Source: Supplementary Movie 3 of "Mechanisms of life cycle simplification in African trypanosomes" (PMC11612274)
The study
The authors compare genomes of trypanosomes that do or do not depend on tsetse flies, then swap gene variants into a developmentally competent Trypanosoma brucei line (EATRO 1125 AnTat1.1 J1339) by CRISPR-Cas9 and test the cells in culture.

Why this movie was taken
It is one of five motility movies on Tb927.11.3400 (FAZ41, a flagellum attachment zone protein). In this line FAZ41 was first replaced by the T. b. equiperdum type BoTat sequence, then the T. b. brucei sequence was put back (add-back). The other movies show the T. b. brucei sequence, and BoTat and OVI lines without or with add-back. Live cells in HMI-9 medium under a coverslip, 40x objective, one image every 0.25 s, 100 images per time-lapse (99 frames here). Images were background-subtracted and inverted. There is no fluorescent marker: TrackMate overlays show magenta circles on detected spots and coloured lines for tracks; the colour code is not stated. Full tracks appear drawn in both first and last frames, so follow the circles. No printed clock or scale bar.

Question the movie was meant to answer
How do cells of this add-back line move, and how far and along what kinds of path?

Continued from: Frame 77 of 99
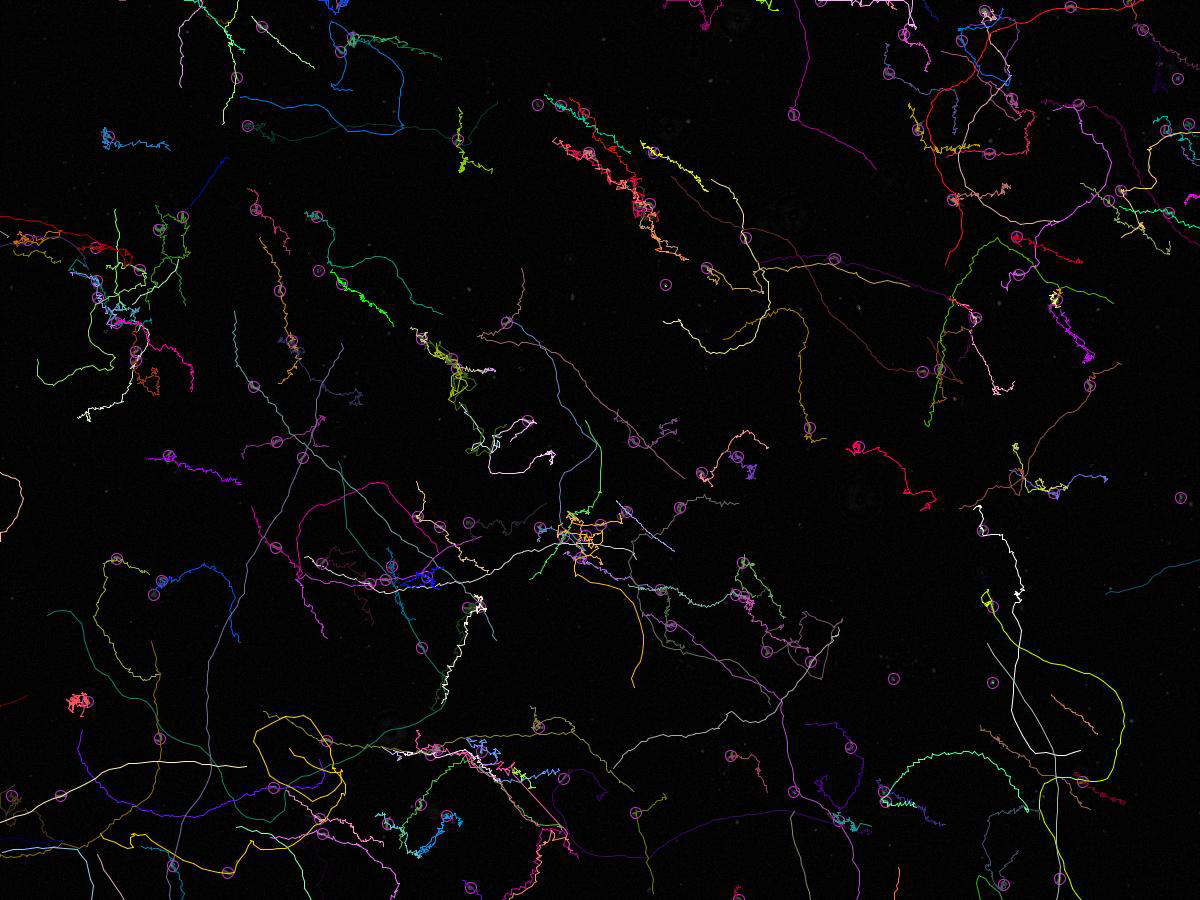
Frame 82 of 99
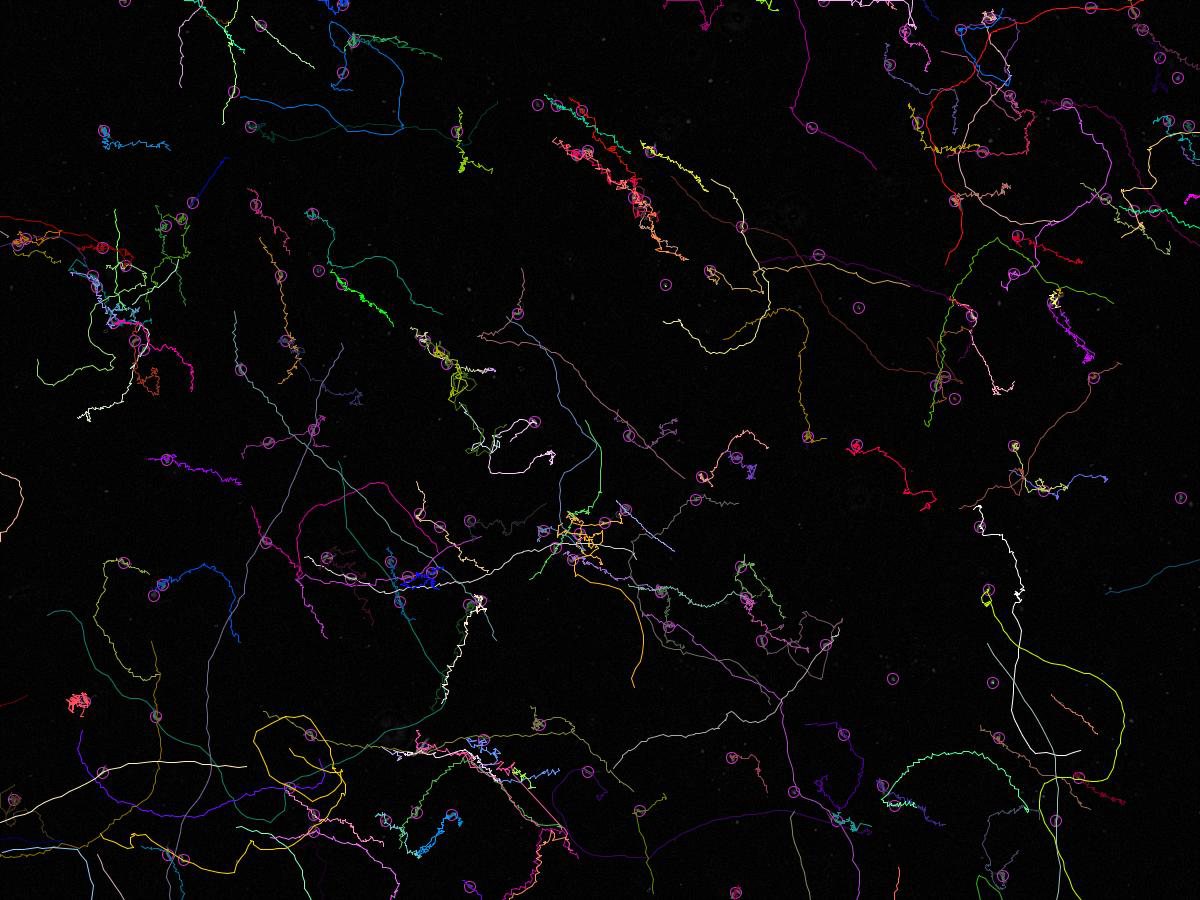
The lower-right swimmer now passes from propulsion to near-arrest, the stall its path suggested. It runs on for about three-quarters of a second and then stops at the small knot, so over the interval it covers about half as much ground as the fastest cells. Its regular tip-to-base beat has probably given way to reversal, pausing or irregular bending, though tilting or sticking to the glass could also slow it. No circled neighbour is close, so a run can end without crowding, as it did for the right-side swimmer earlier, and some stalls may be spontaneous.

Directed swimming continues elsewhere. The cell that left the lower-left loop climbs its smooth diagonal path in almost equal steps, so its earlier sharp turn has not been followed by a halt. At far left, two fast cells move in opposite directions, and another runs upward at bottom right.

The two cells that parted at the tangle's upper edge keep moving away from it on separate headings, while most slow cells creep as before.

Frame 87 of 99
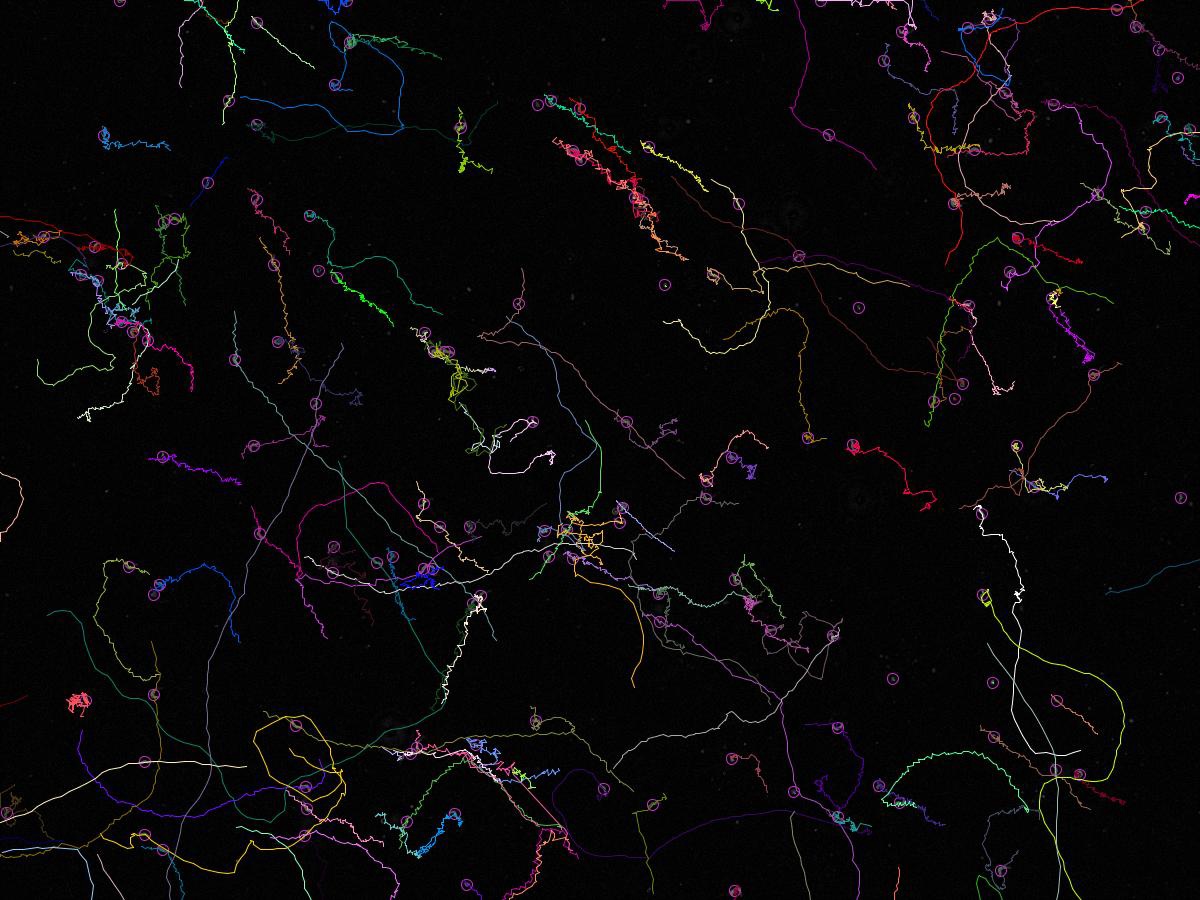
The lower-right swimmer's arrest now looks sustained: it shifts only slightly around its knot throughout these 1.25 seconds, longer than the brief falters at bends. With no neighbour crowding it, prolonged irregular or reversed beating, or attachment to the glass, is more likely than a collision. A new run, which would reveal a reorientation, has not begun.

The cell that left the lower-left loop keeps climbing its diagonal path and passes right beside a slow, jagged-track cell. Their circles come close and then separate, and the runner loses little speed, so its flagellum probably kept beating regularly through another close encounter. The bottom-right runner goes upward fastest of all, while the far-left runner crosses almost sideways at comparable speed, again showing independent thrust.

The straight runner still advances, now for over 15 seconds, though more slowly than these three, so persistence does not require the highest speed. One former tangle cell swims on steadily down and away, across the direction of the creep, so it has truly resumed swimming rather than been washed out. Slow cells creep as before.

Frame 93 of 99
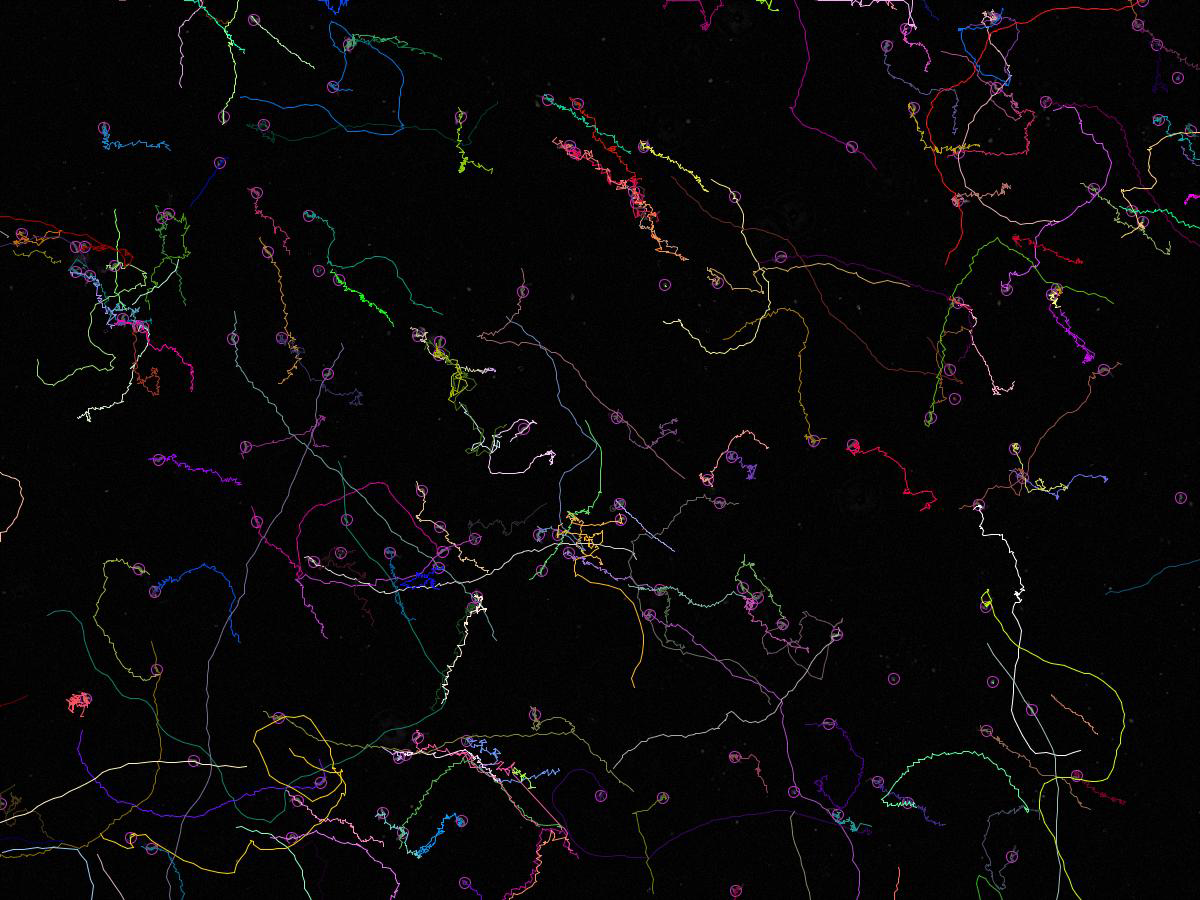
Steady propulsion and arrest persist side by side, with no clear new switch between them. The cell that left the lower-left loop takes nearly even steps as its diagonal course bends upward, so its flagellum probably keeps sending tip-to-base waves while a mild beat bias or nearby glass steers it. The bottom-right and far-left runners roughly match or exceed its progress on different headings. The straight runner gains only about half as much ground as the fastest, yet holds its course after some 17 seconds, again separating persistence from speed.

The lower-right swimmer remains at its knot, but shifts slightly downward, against the usual creep. This makes rigid attachment less likely than weak, irregular beating, although pivoting on a tether would also fit. The former tangle cell keeps swimming down and away at two to three times the rate of the drift and across it. A second one, which left on the right, has stopped gaining ground, so recovery of a regular beat lasts longer in one cell than in the other. Slow cells otherwise behave as before.

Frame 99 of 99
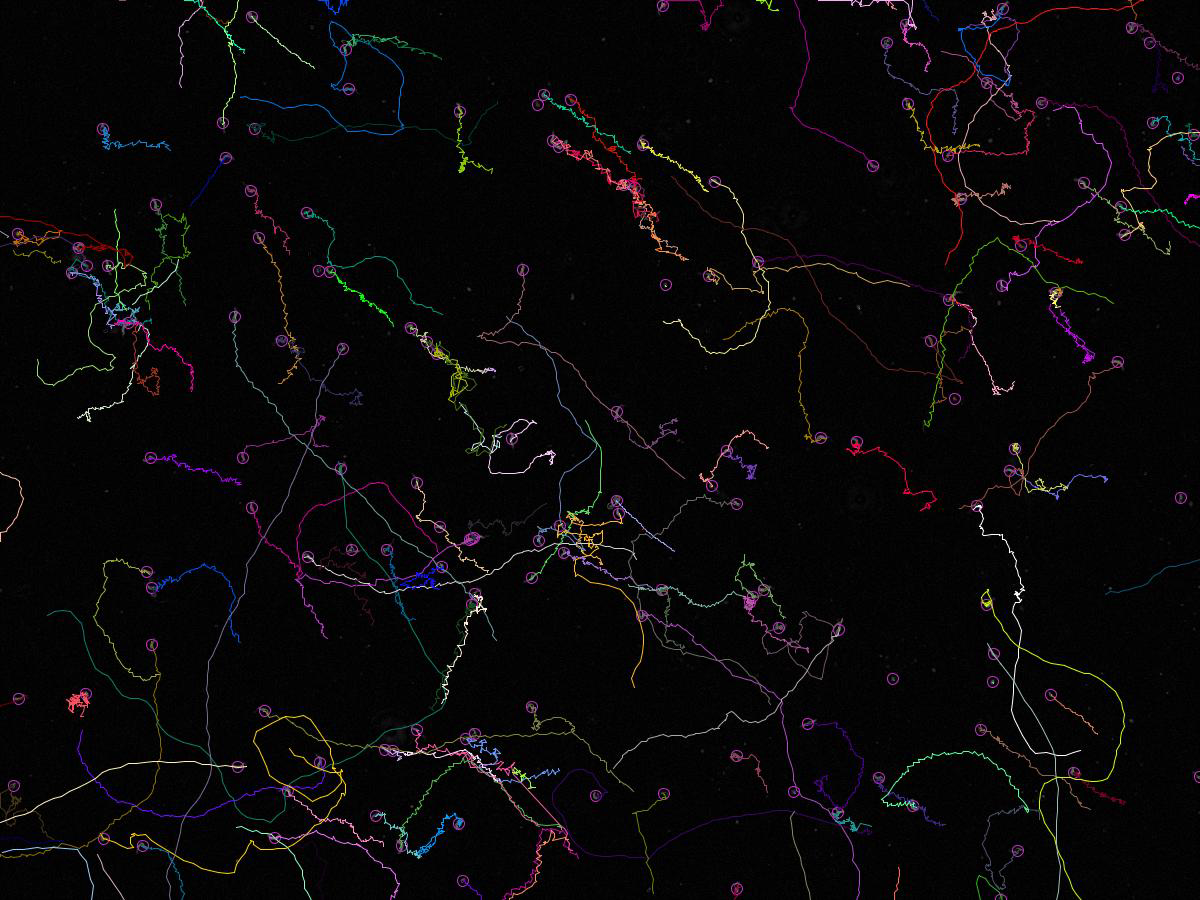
Running and arrest persist side by side to the end. The bottom-right runner gains the most ground, the cell from the lower-left loop finishes its climb, and the far-left runner holds its own heading. The straight runner is slower than all three and has lost about two fifths of its early speed, yet after nearly 19 seconds it has crossed about half the field's height. The cell from the loop has swum a longer path but ends nearer to where it began, because it kept turning. How far a cell gets thus depends on holding a heading as well as on speed.

The lower-right swimmer scarcely moves at its knot. Its earlier downward shift has not continued, so it no longer argues much against attachment; irregular beating is equally possible. One former tangle cell is still swimming away, while most slow cells drift as before beside fixed spots.

This add-back line therefore contains persistent straight, curved and stop-start swimmers alongside many that gain little ground. Some cells are clearly capable of propulsion, but whether restoring T. brucei FAZ41 changed their share requires the companion movies.

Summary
Each trypanosome swims by beating one flagellum attached along its body, so FAZ41's attachment zone lies between the beat and the body's movement. Regular tip-to-base waves, about 18 per second in other *T. brucei* work (PMC3499580) but unresolved here, probably drive the smooth runs. From 0 to 4 s, runners separated from jagged-path cells that gained little ground. A swimmer slowed at the central tangle by 4.5 s and then turned; another reached its upper edge and lingered there. A third crossed the tangle without stopping. An isolated fast swimmer on the right lost its run at about 6 s and moved off weakly about 5 s later. At 12–16 s one cell entered the tangle, halted for about a second and came back out along its entry line. From about 17 s the tangle cells dispersed on separate headings. The lower-left looping cell faltered three times without ending its travel. The lower-right swimmer stopped at about 20 s and stayed near rest. The straight runner kept its course while losing about 40% of its speed. Most slow cells crept one way at the rate of two straight gliders while some 15 spots stayed fixed, so weak fluid drift accounts for much of their displacement.

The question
The movie answers it partly. Add-back cells follow nearly straight paths, broad arcs or loops, stop-start paths, or compact jagged paths with little net gain. Frames 24–34 show opposing runs and close passes, 14–29 and 50–66 stops with reorientation, and 77–99 a run ending in arrest. The best runners move roughly ten times as fast as the drift. The straight runner crosses about half the field's height from 6 s on; the cell that leaves the lower-left loop swims a longer path but ends nearer its start. Many non-persistent cells are expected: in HMI-9 medium only about a quarter of cells swam persistently in other work (PMC3499580). Absolute speeds remain unknown without a scale bar. Measured the same way in the companion movies, fast 4-second stretches (net of drift, fixed spots excluded) made up about 20% here, 27% in BoTat without add-back, 34% with the *T. brucei* sequence, 9% in OVI and 26% in OVI add-back. This field thus shows no visible gain over BoTat, but one field per line, very different cell densities and different drift make that inconclusive.

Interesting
First, turning shows no shared handedness. Of 62 runs measured, 17 turned mainly counterclockwise, 17 clockwise and 28 stayed nearly straight. A consistent steering by chiral body rotation near one glass surface would bias this. Confidence is moderate, since cells near both surfaces could cancel. Focusing on each surface separately would test it.

Second, jagged paths need not mean no propulsion. One lower-right cell zigzags finely yet travels around a broad arc, unlike the common creep. Body wobble sampled too slowly could explain it. I am fairly confident of the path, not the cause. High-speed imaging of the flagellum would test this.

Third, stops do not require crowding, and many are reversible. The right-side and lower-right cells stopped with no neighbour near, a cell crossed the tangle unhindered, and cells arrested there later left. One backed out along its entry line, as beat reversal would produce, though a U-turn is possible. Faster movies resolving which end leads would separate reversal from turning, and non-stick glass would test adhesion.

